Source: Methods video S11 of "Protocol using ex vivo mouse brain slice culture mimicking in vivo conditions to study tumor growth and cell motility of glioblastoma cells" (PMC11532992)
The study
A methods paper. Fresh mouse brains are cut into 400 µm coronal slices and kept alive on transwell membranes at an air-liquid interface. Fluorescent glioblastoma cells, mixed with extracellular matrix gel, are injected into the cortex above the corpus callosum and followed for up to about ten days.

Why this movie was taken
It belongs to the set illustrating single-cell tracking, used to measure the speed of individual cells. It is a single panel from an IncuCyte live-cell imaging system, showing two differently labelled cell populations together: one carries GFP (green), the other RFP (red). The paper does not say which cells or conditions the two colours stand for, nor whether any treatment was given. There are 97 frames. No clock or scale bar is printed; the frame interval is not stated for this movie, and the protocol's general setting (4x objective, one image every 2 h for 24 h) does not match the frame count.

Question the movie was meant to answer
How do individual cells of two differently labelled populations behave over time in the same brain slice?

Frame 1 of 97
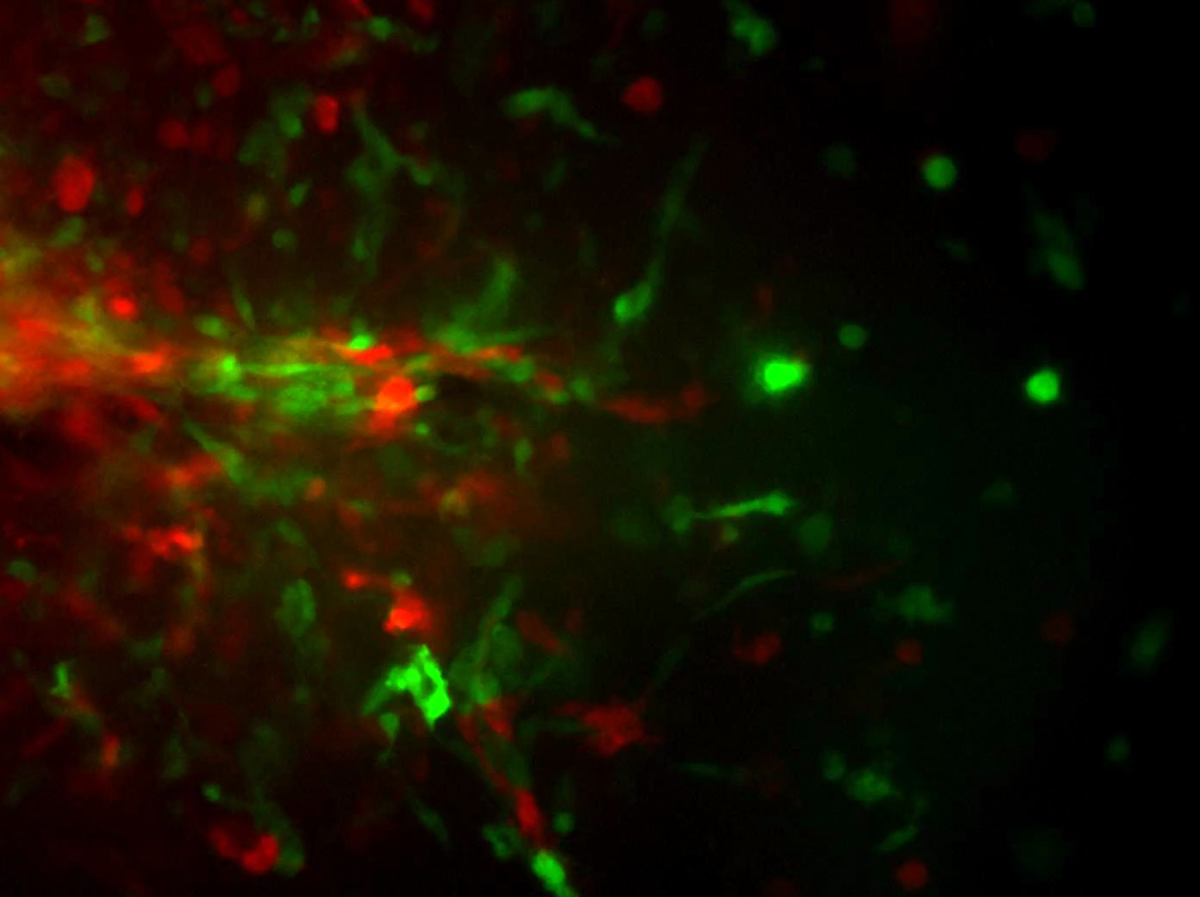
Two populations of glioblastoma cells, one marked with GFP and the other with RFP, share a living slice of mouse brain. The host neurons, glia, vessels and fibre tracts are present but unlabelled, so only the tumor cells show. In other work, glioblastoma cells invade brain by extending a thin leading process along vessels or white-matter fibres, then using actomyosin contraction to squeeze the nucleus and cell body through the narrow spaces. Tracking individual cells will show whether the two populations move at different speeds or in different ways.

The tumor has already dispersed at this point. Cells of both labels crowd into a dense strand that thins as it extends into sparser tissue, and many within it are stretched along its axis. They are probably following a shared guide such as a vessel or fibre bundle, although the injection track could also shape this strand. Beyond it, isolated GFP cells have spindle bodies with long processes, a shape suited to migration, while others of both labels are round, which could mean resting, dividing, dying or seen end-on. The populations are intermingled rather than sorted into territories; mixed signal in the densest part probably comes from cells overlapping in depth. A single frame cannot show who is moving.

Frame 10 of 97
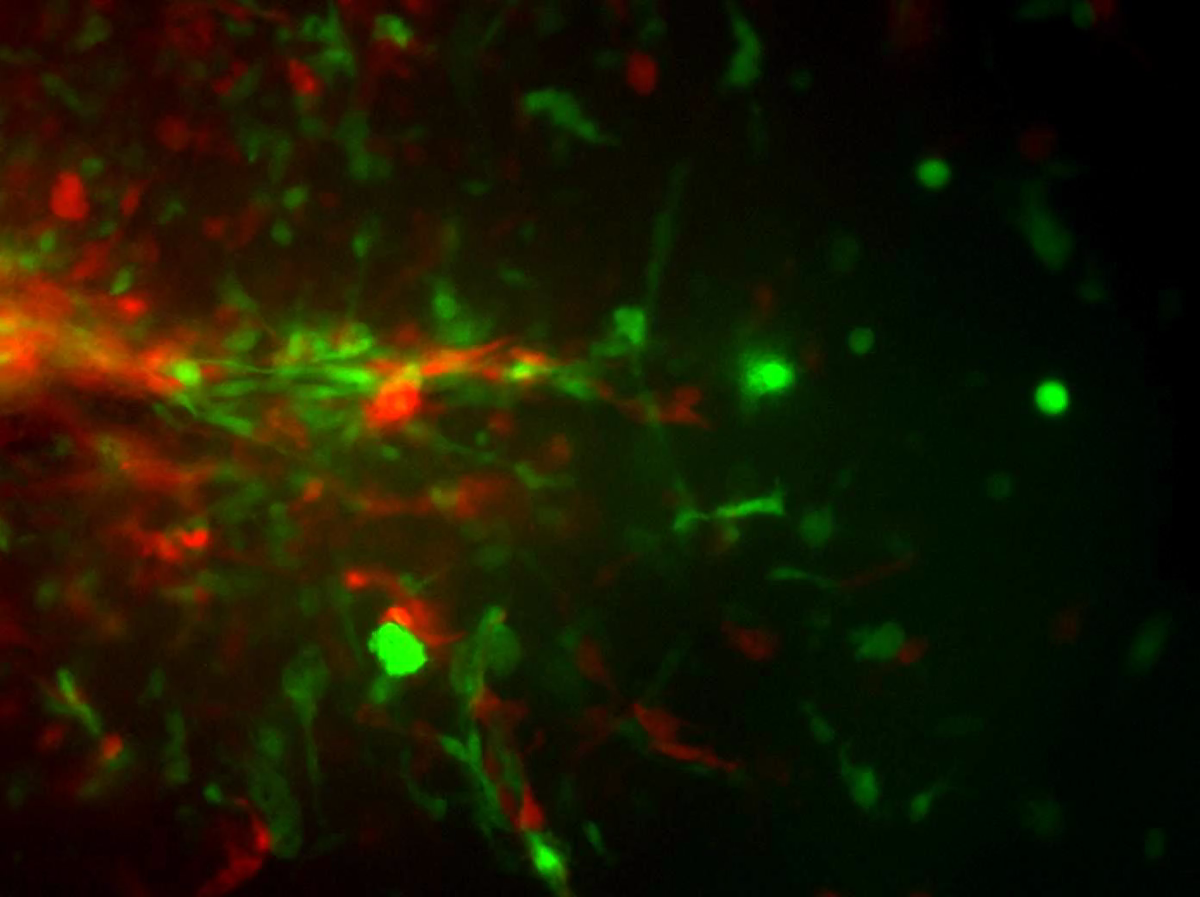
Motility is uneven within both populations: some cells are remodelling and advancing while neighbours stay put. Below the strand, an RFP cell that began as a multipolar star has polarised into a spindle, pushing a tapered process into sparser tissue, and its body has shifted about one cell diameter the same way. This fits the leading-process mode of invasion. A slender GFP cell also advanced outward, while the nearby GFP spindle with long processes hardly moved, so elongation alone does not mean migration.

The brightest GFP cell moved nearly a body diameter toward an RFP neighbour while reshaping its lobes around a dark gap, then abruptly drew into a compact ball against that neighbour. Rising cortical actomyosin tension could do this, as part of the movement itself. Rounding for mitosis is one possibility, retraction or early death another; a split or fragmentation would decide.

Within the strand, cells of both labels rearranged but stayed aligned, supporting a shared guide. The round GFP cells at the periphery barely moved, so they are probably not migrating now.

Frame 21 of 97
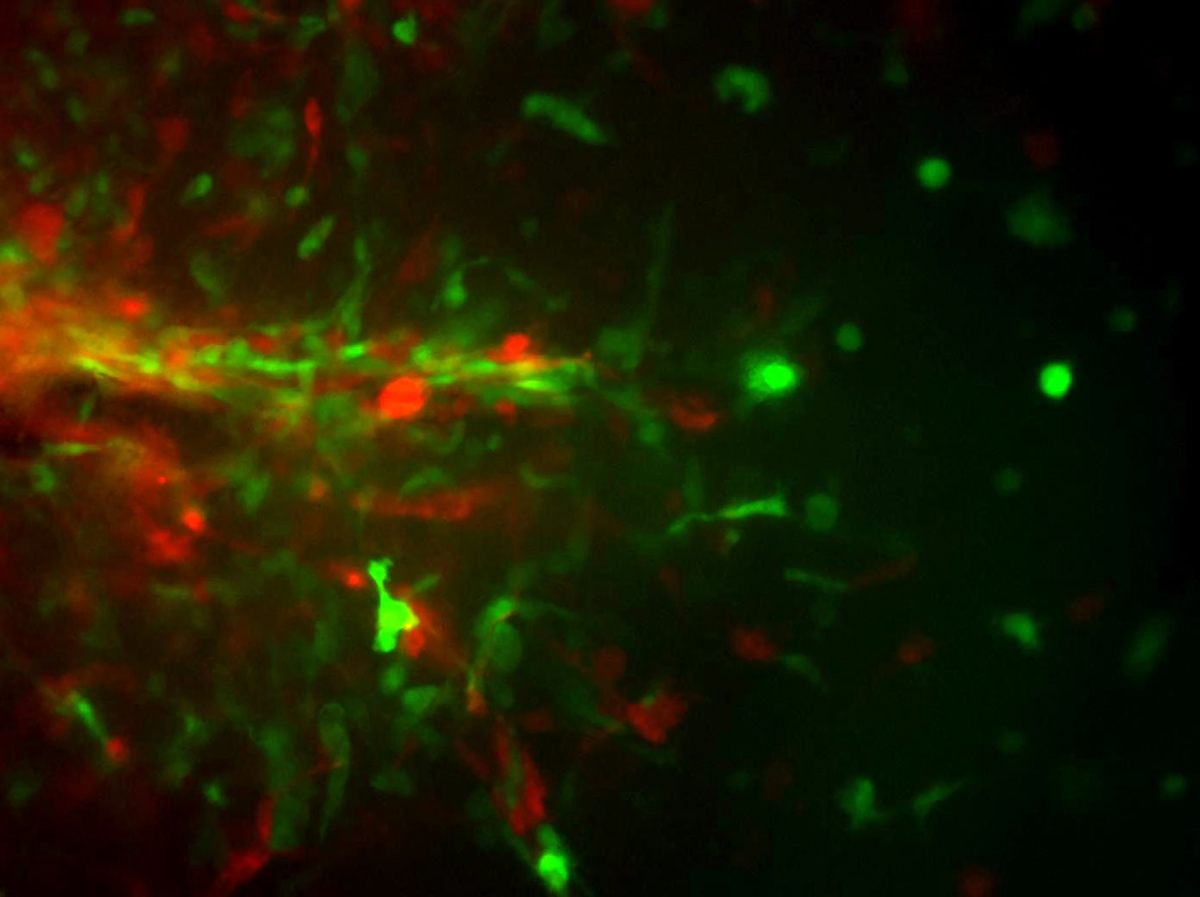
The brightest GFP cell has left its compact state and re-polarised. While balled up it closed a further two-thirds of a body diameter, staying against its RFP neighbour, then stopped and in the last few frames pushed out a point that became a long process with a knobbed tip, as its body narrowed. It neither split nor broke up, so the rounding was probably a contractile phase of movement, and division or death now looks unlikely. Its RFP neighbour, still in contact, drew in its own process.

Polarity is reversible in the RFP population too: the spindle lost its leading process and drew back into a broad star. Its body kept about two-thirds of the ground it had gained, though, so the cycle left a small net advance. By contrast, a GFP cell at the sparse margin stretched, travelled about three body lengths outward past a nearly stationary RFP cell, then shortened again, which fits extension followed by body translocation.

Slender GFP cells now extend along the strand's tip, while the peripheral round cells remain in place. One fast cell cannot establish a difference between the populations.

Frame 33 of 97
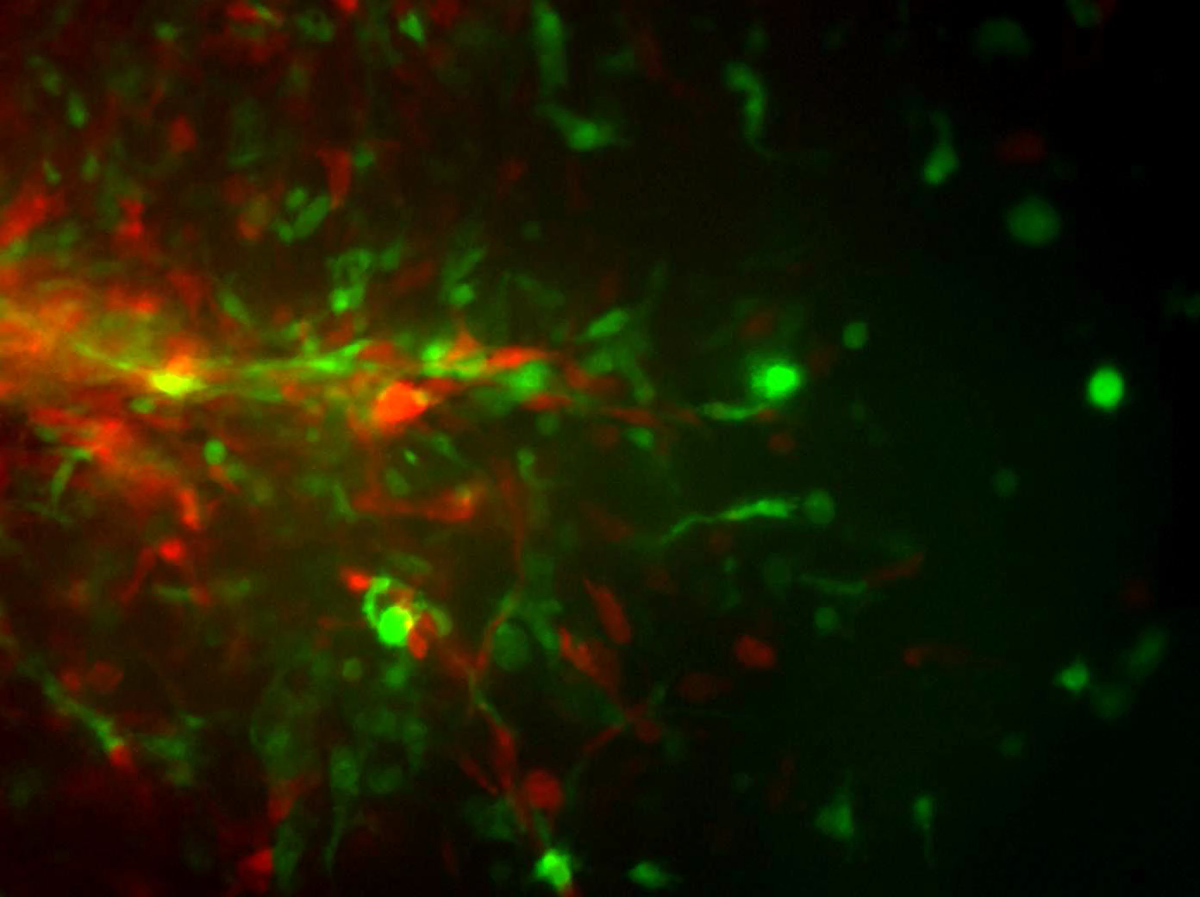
Round shape is a reversible state here, and it does not always mean standing still. One peripheral round GFP cell has polarised into a teardrop with a process. The brightest of them slipped steadily outward for about one and a half body diameters, farther than the other round cells, while staying round; rounded, amoeboid-like movement or passive displacement could explain that. The GFP cell that had crossed the sparse margin continues outward for another body length or so.

The brightest inner GFP cell withdrew its knobbed process, reshaped its lobes and balled up again, leaving thin arms curved around a dark space. It is still beside its RFP neighbour, so protrusion and contraction are cycling without net travel, probably because it is anchored or probing an unlabelled structure.

Beyond the strand's tip, a slender GFP cell advanced along the same axis toward a bright stationary GFP cell, with RFP cells aligned behind it, which strengthens the case for a shared guide. The RFP star opened into a loop and gave way to spindles nearby; overlapping cells separating is as plausible as one cell remodelling.

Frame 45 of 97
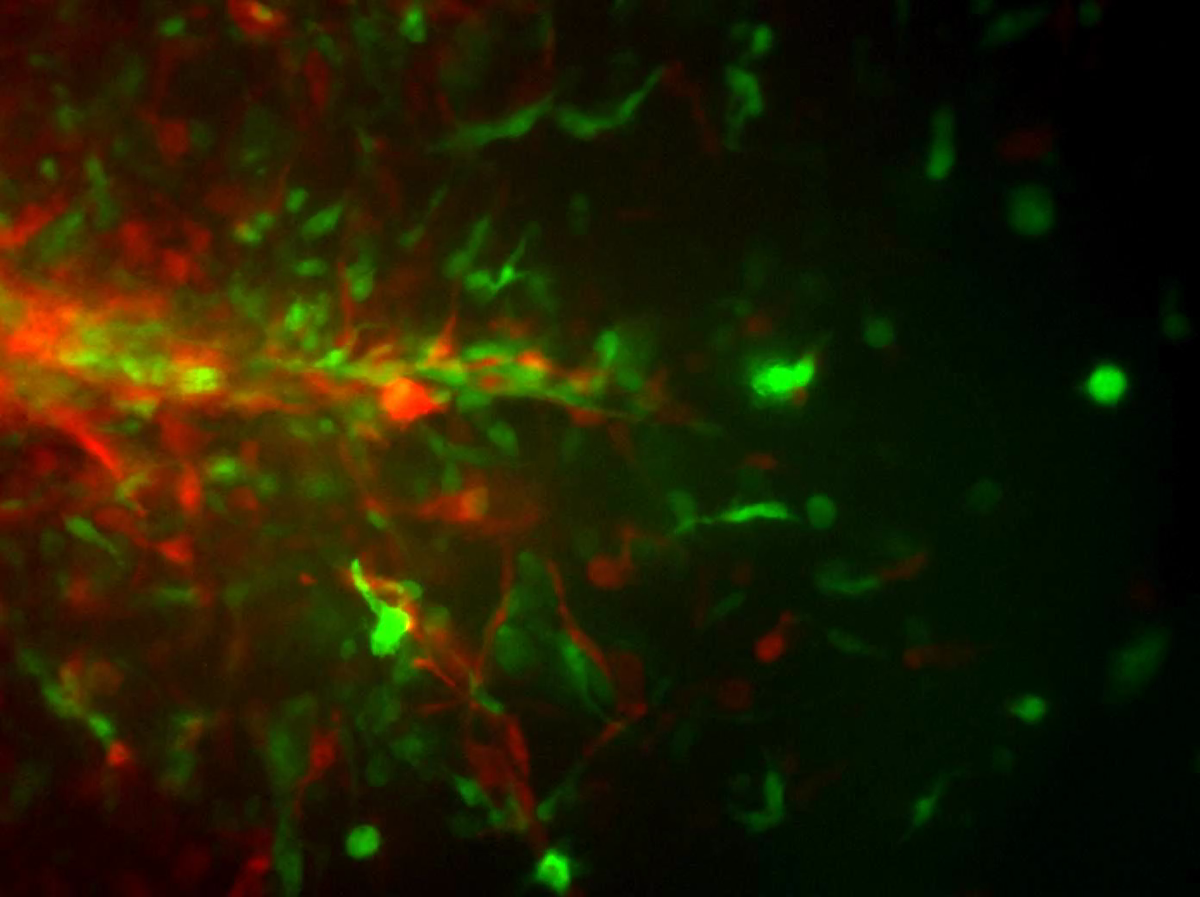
Cells of both labels now show the leading-process mode more clearly. The slender GFP cell that advanced beyond the strand's tip reaches the bright stationary GFP cell, its signal merges with that cell's, and a pointed lobe then appears on the opposite, outward side. It is probably sliding past at another depth. On the flank of the strand, an RFP cell goes from compact to a long process pointing obliquely away, then thickens into a spindle, so the strand's axis is not the only route. In the sparse tissue above, GFP cells swing their processes around and end as two spindles nearly end to end; overlap hides whether they began as one cell.

The brightest inner GFP cell sends out another long process, still without net travel. Below it, a GFP spindle shortens into a smooth ball, while a rounded RFP cell spreads out again. Mitosis is possible in either, but I see no clear daughters.

Movement is not always outward: the GFP cell that had crossed the margin outward now turns back, drifting inward as it becomes lens-shaped. The brightest peripheral round cell makes no net progress, which weakens my suggestion of sustained amoeboid movement.

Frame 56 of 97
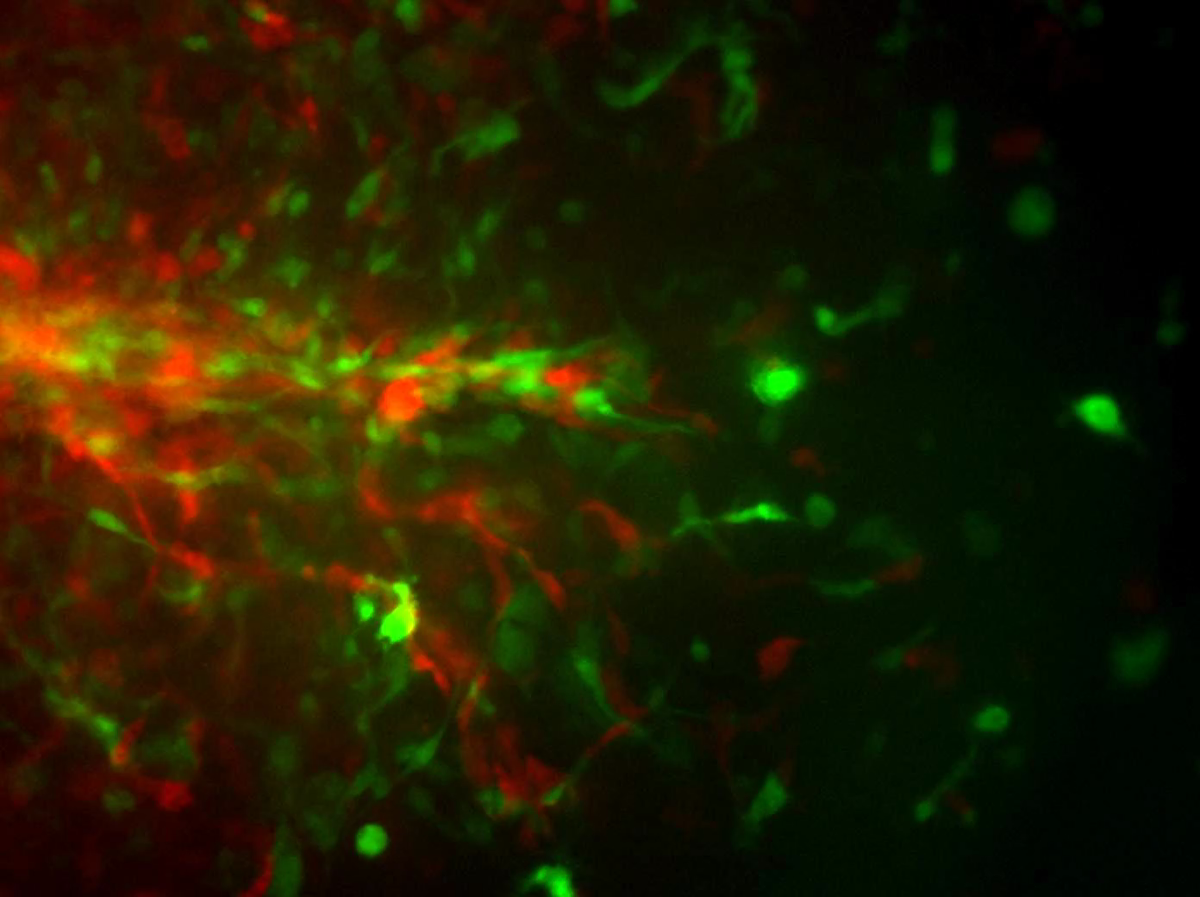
Contact between tumor cells looks transient here. The two GFP spindles I saw end to end above the strand have separated: one shortened while the other stretched outward, so they are now clearly two cells. Beyond the strand's tip, a small GFP cell comes away from the outward side of the bright stationary GFP cell, behind a thin leading process. It is as bright as the slender cell that went in, and the stationary cell returns to its earlier size, so the slender cell most likely slid past; division is not needed. Its process now meets a paler GFP cell, which has itself stretched outward.

At the strand's tip, a compact GFP cell extended a long process along the axis, further supporting a shared guide. The brightest peripheral round cell shifted sideways by most of a body diameter and became a pointed teardrop, so it can polarise too.

The inner bright GFP cell withdrew its process, grew several lobes and arms, then compacted again, still in place. Near the margin, the inward-drifting GFP cell continued inward, and a thin process now spans toward it from a GFP neighbour; whether they are joined is unclear.

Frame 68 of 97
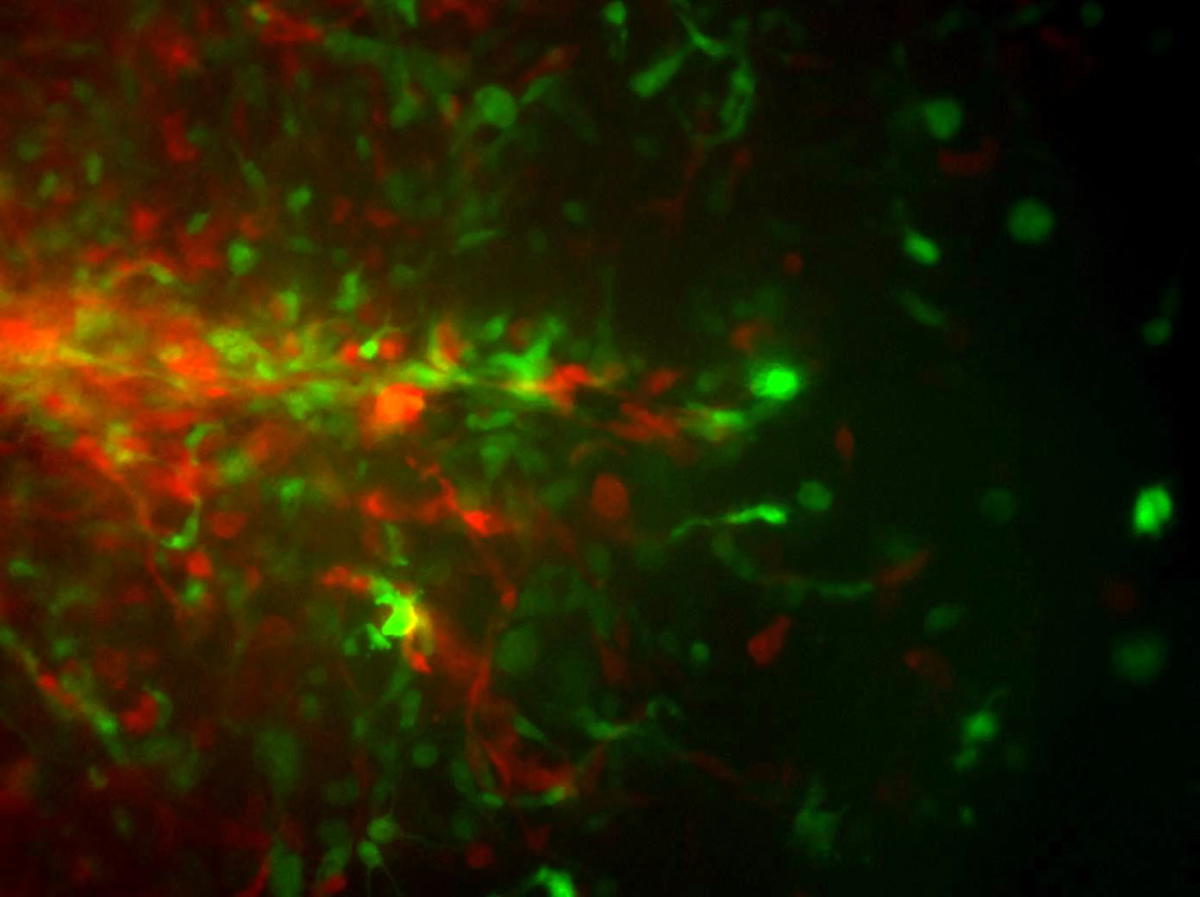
The GFP cell that slid past the bright stationary one now overtakes a second neighbour. Its small body shoots along its own leading process, by as much as a body diameter per frame, until it reaches the paler GFP cell; the two overlap, then separate as a bright body and a pale one. Both were visible before contact and kept their different brightness, so this is passing, not division. It is a clear case of extension followed by body translocation.

Division is better supported below the inner bright cell. The GFP cell that had shortened into a smooth ball stays round, becomes two-lobed around frame 62, and by frame 67 gives two smaller, adjacent bodies with fine processes. Rounding followed by two products fits mitosis, although chromosomes are unlabelled. In other slice work, glioblastoma cells stop migrating while they divide (PMC6503361).

The brightest peripheral GFP cell travelled about three body diameters along and outward near the margin behind a short process, which suggests active, polarised migration. Cells of both labels extended the strand's tip toward the bright stationary GFP cell. The inner bright cell still rebuilds branched arms without net travel.

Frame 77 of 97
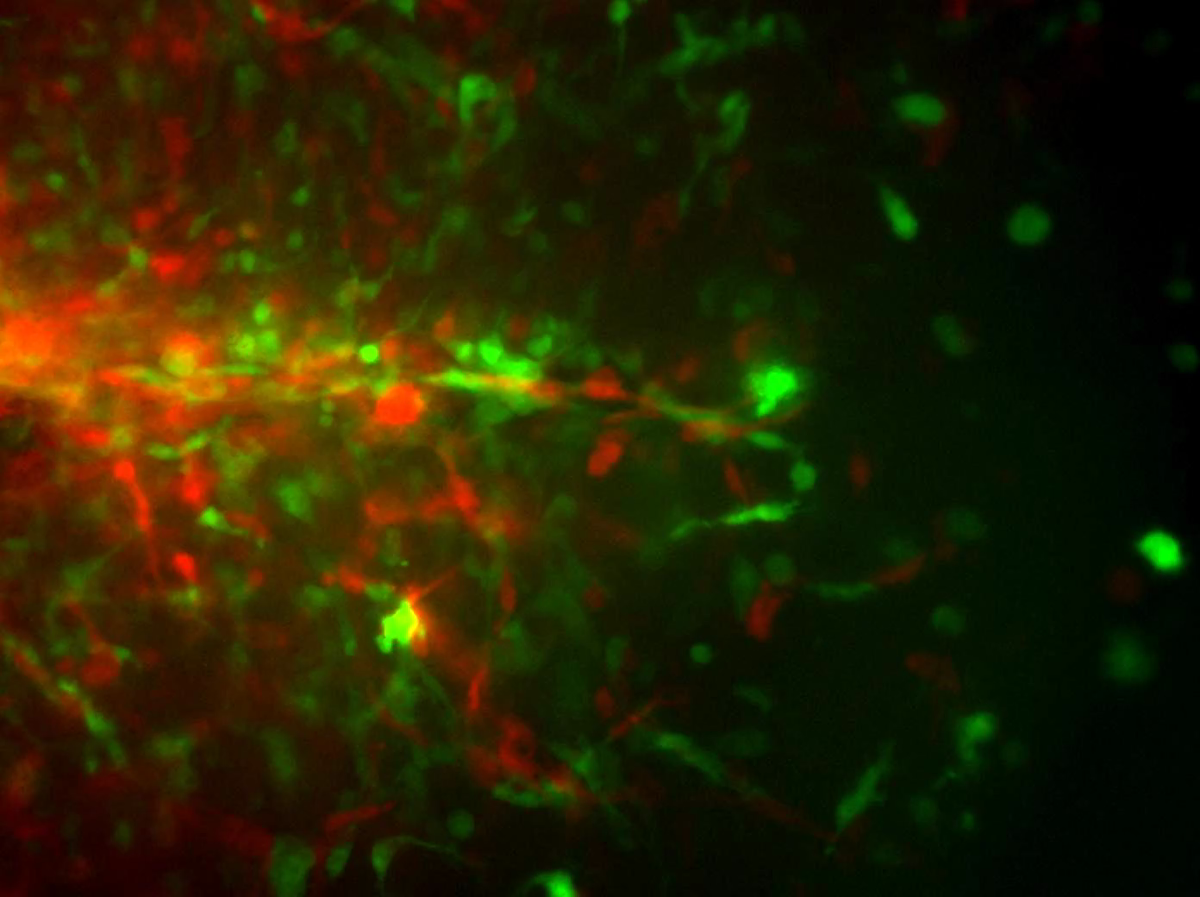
The RFP population now gives its best division candidate. An RFP cell below the strand moves more than a body diameter toward it, rounds into a small, bright ball, pinches into two similar lobes in frame 76, and then lengthens with the lobes still joined. Rounding followed by a cleft through the middle is what cytokinesis would look like, though chromosomes are unlabelled and the two halves have not yet parted.

Several GFP cells complete brief polarise-and-move cycles. Just below the strand, a bent GFP cell withdraws its process and compacts, then sends a thin process in a new direction and stretches into a rod. It then shortens with its body in the space the process had occupied, a net gain of about one and a half body widths. At the lower margin, the broad GFP star draws into an oblique spindle and shifts outward, while the GFP cell that overtook its neighbours bends and turns inward.

The brightest peripheral GFP cell keeps gliding along the margin with little protrusion, supporting sustained motility. At the strand's tip, cells of both labels align as slender spindles. The inner bright GFP cell loses its branched arms and compacts in place again.

